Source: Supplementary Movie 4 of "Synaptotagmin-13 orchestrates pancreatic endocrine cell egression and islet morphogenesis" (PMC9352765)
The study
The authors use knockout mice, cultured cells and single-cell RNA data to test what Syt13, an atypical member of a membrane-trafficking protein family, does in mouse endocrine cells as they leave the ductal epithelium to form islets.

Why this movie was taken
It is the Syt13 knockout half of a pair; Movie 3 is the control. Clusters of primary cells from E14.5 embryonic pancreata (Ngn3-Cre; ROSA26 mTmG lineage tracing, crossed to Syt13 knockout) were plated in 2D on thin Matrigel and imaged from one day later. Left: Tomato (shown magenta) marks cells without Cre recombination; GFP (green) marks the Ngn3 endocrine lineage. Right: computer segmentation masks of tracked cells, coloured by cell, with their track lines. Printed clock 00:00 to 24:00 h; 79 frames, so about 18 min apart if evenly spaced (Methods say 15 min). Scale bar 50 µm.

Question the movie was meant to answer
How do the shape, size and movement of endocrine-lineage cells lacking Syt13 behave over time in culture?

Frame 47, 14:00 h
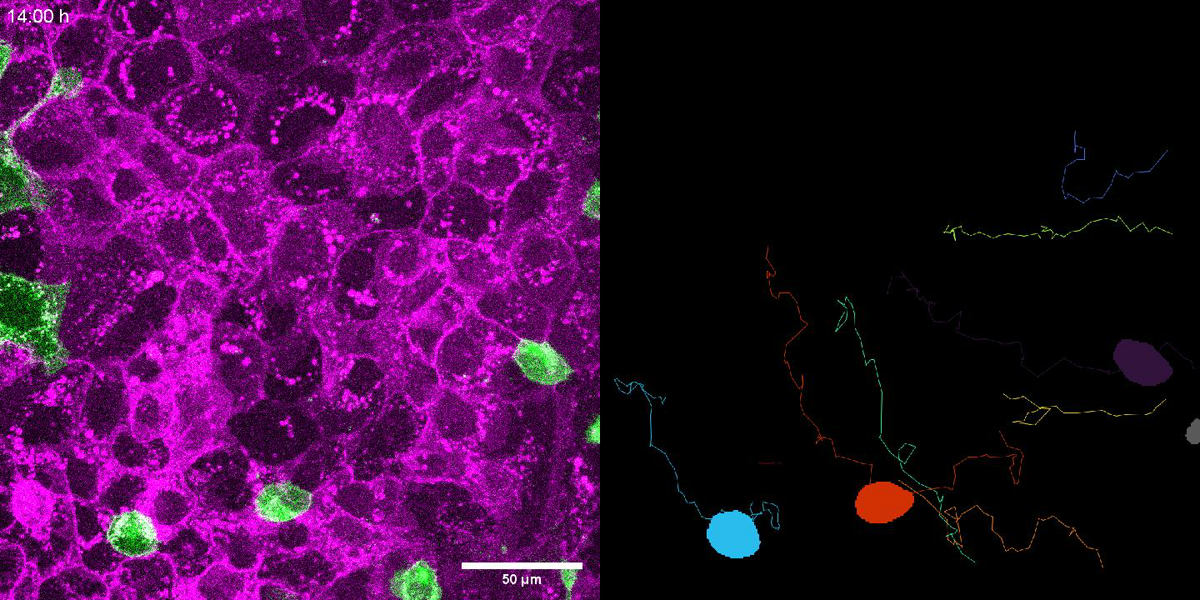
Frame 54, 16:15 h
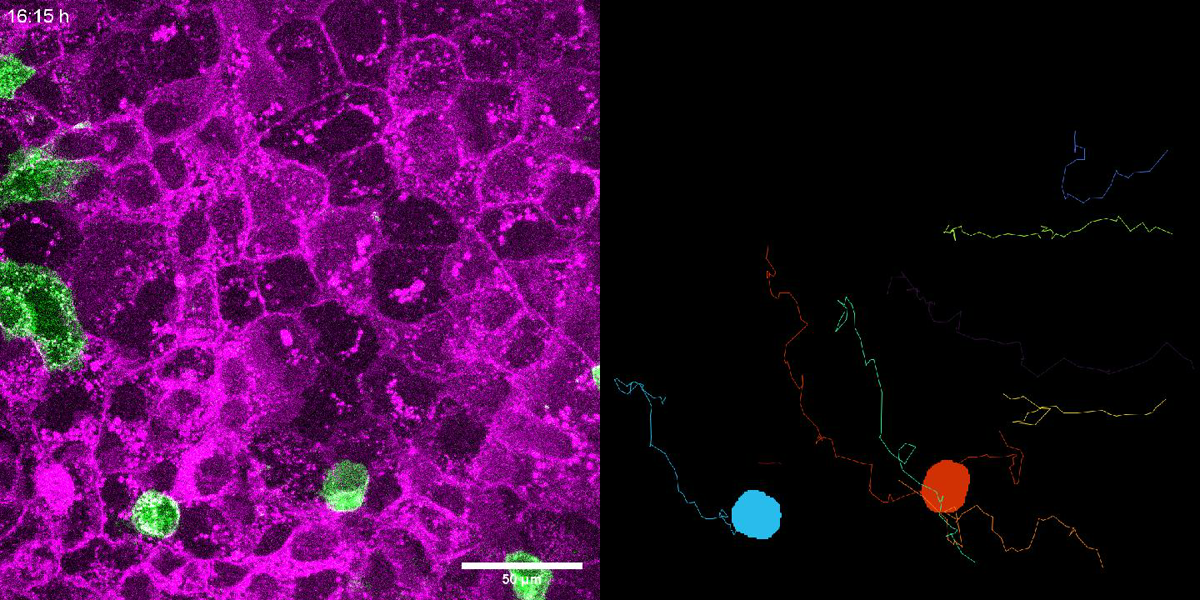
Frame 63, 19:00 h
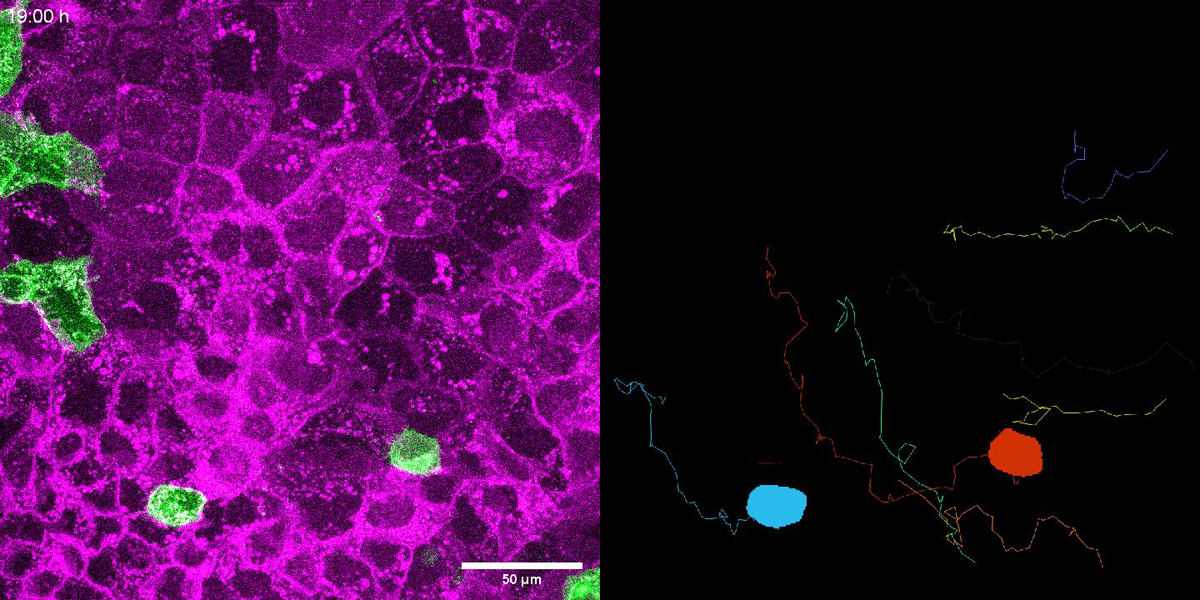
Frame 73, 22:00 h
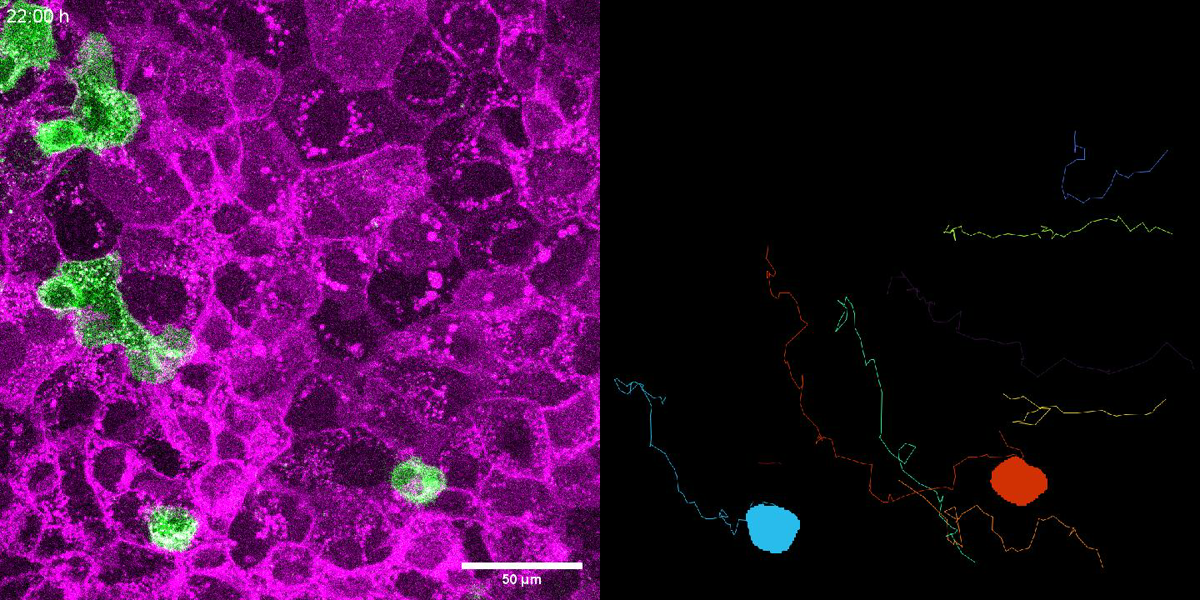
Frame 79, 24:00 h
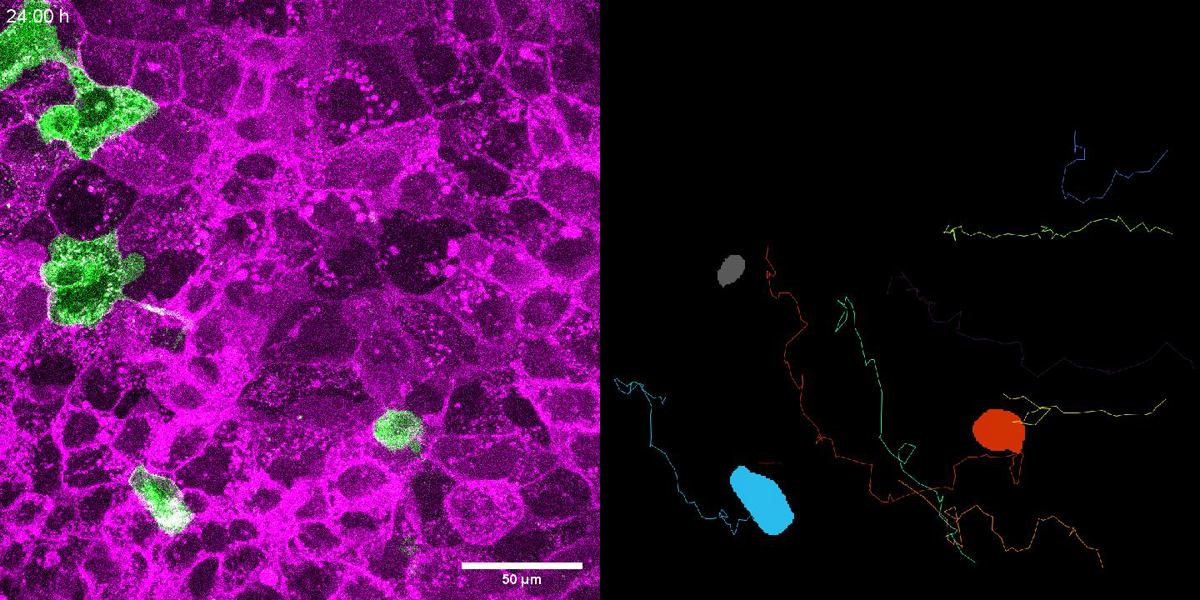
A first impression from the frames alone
A knockout lineage cell builds a long foot under or over its neighbours, then withdraws it without its body following. Seen: from about 19:30 h the cell extends a broad, thin GFP-positive foot whose front gains roughly 35–40 µm by 22:00 h, while the body and an adjacent Tomato cell move only about 16 µm. Tomato overlaps the foot, its base narrows to a neck, and by 24:00 h the foot is gone, leaving a thin strand and a lobed body. Established: productive migration needs front adhesions to transmit traction to the body and the rear to release. Inference: protrusion is intact but its coupling to body translocation fails, either because front adhesions are weak, because the body is tethered to its GFP-positive neighbour, or because the sheet reversal shears the foot off. A trafficking protein could plausibly act at adhesion turnover, but one event cannot show that.

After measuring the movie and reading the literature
Pancreas cell's long foot collapses to a strand
One mouse pancreas cell lacking Syt13 pushed a broad foot about 38 µm among its neighbours over three to four hours, and within an hour the foot had collapsed to a thin strand that still reached as far out; a smaller collapse to a strand was also seen in one cell of the normal control culture, so nothing ties it to the missing gene.

What cannot be tested comes first. One event in one knockout cluster, with no z-stack and no adhesion marker, cannot show a cause, and one control movie cannot give a rate.

The event itself is real. Between 19:30 and 23:00 h one Ngn3-lineage cell, joined to a small round GFP-positive neighbour, pushed a broad foot toward the lower right. Its edge advanced about 38 µm; its nucleus and the adjacent dark Tomato cell each moved about 18 µm. Full-rate flow, checked with a known shift, shows tissue around the foot moving about 11 µm the other way in x, so this is not drift. The foot has no nucleus and stays joined to the body. Tomato over it is about 1.6 times that over the body, which fits overlap with neighbours, above or below.

The foot was then lost in width rather than length. Its area fell from 671 to 122 µm² between 22:30 and 24:00, while the farthest reach stayed near 50 µm. This holds at three of four thresholds; at the strictest the final strand is too dim to count. Reach is a farthest pixel, not a tracked point, and the tip moved back about 5 µm, roughly with its tissue.

This speaks against weak adhesion, which should release the end, and against shear, which should change the distance between the ends. A tether to the neighbour is untested. The paper's data, Itgα6 retained at the front of knockout cells, point if anywhere to too much adhesion.

Comparison is mixed. In control Movie 3 one cell's broad spur narrows to a bright strand, so the kind of event is not confined to knockout. But that control strand shortened away within about an hour, a control edge process shortened from 34 to 12 µm, and no control foot was as broad. A second knockout cell kept a fan-ended strand for about 4.5 h; a control edge process lasted about 3 h. Two cases a side cannot separate genotype from position. The paper reports no significant difference in speed, area or solidity and measures no protrusions.

'Failed' body movement is not shown either: the body moved the same way during extension, and the movie ends soon after the collapse.

Feet beneath neighbours in moving epithelia are known (PMC8784505), as are endocrine-cell protrusions that extend and retract (PMC5818004). What is left is one example in mouse endocrine-lineage cells, most simply an ordinary protrusion-collapse cycle.

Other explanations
1) Knockout over-adhesion at the front (paper: Itgα6 retained at the distal domain in knockout; Syt13 overexpression shrinks focal adhesions in MDCK). For: reach kept here; second knockout strand lasted about 4.5 h. Against: control cells also make strands; no adhesion marker; Itgα6 was measured in tissue, not in this culture. About 12%.
2) Weak front adhesions (first reader). Against: reach kept for 45 min while the foot collapsed; opposite in sign to the paper's data. Under 5%.
3) Shear by the sheet reversal. Against: body-to-tip distance unchanged (51.3 to 50.3 µm) and both ends' tissue moved only about 4-10 µm. Under 5% as main cause; timing may be influenced.
4) Tether to the GFP-positive neighbour. It stays attached throughout and overlies the body by f78-f79. About 5%, untested.
5) Separate cell, focus loss or splice. Continuous foot, no nucleus, neighbours stay sharp, clock continuous except dropped frames. Unlikely.

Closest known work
PMC9352765 (source, opened): same movie; no significant change in shape and speed; foot not described.
PMC8784505 (nearest; opened, passages): cryptic lamellipodia beneath neighbours in collectively migrating MDCK cells. Same: foot overlapping neighbours in an epithelial sheet. Differs: cell type; collapse to a strand not described in the passages read.
PMC5818004 (opened, passages): zebrafish endocrine cells extend and retract fine protrusions (<2 µm wide, mostly <9 µm). Differs: the present foot is broad, about 38 µm, over hours.
PMC3086868, PMC4167701: abstracts only; adhesion strength and protrusion-retraction cycles.
Left as new: only one example in mouse Ngn3-lineage cells in 2D culture.

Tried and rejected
Census of processes reaching >10 µm beyond the body: 62 process-frames in 570 knockout body-frames (10.9%), 35 in 402 control (8.7%). Rejected as a genotype test: frames are not independent, a few edge cells dominate, one cluster each, and it scores the broad foot only once it is a strand (f78-f79). Body centroid from opening is contaminated by the foot at f66-f68 and clipped by the image edge earlier, so the nucleus was read by hand. Tip tracking by farthest pixel is not a material point.

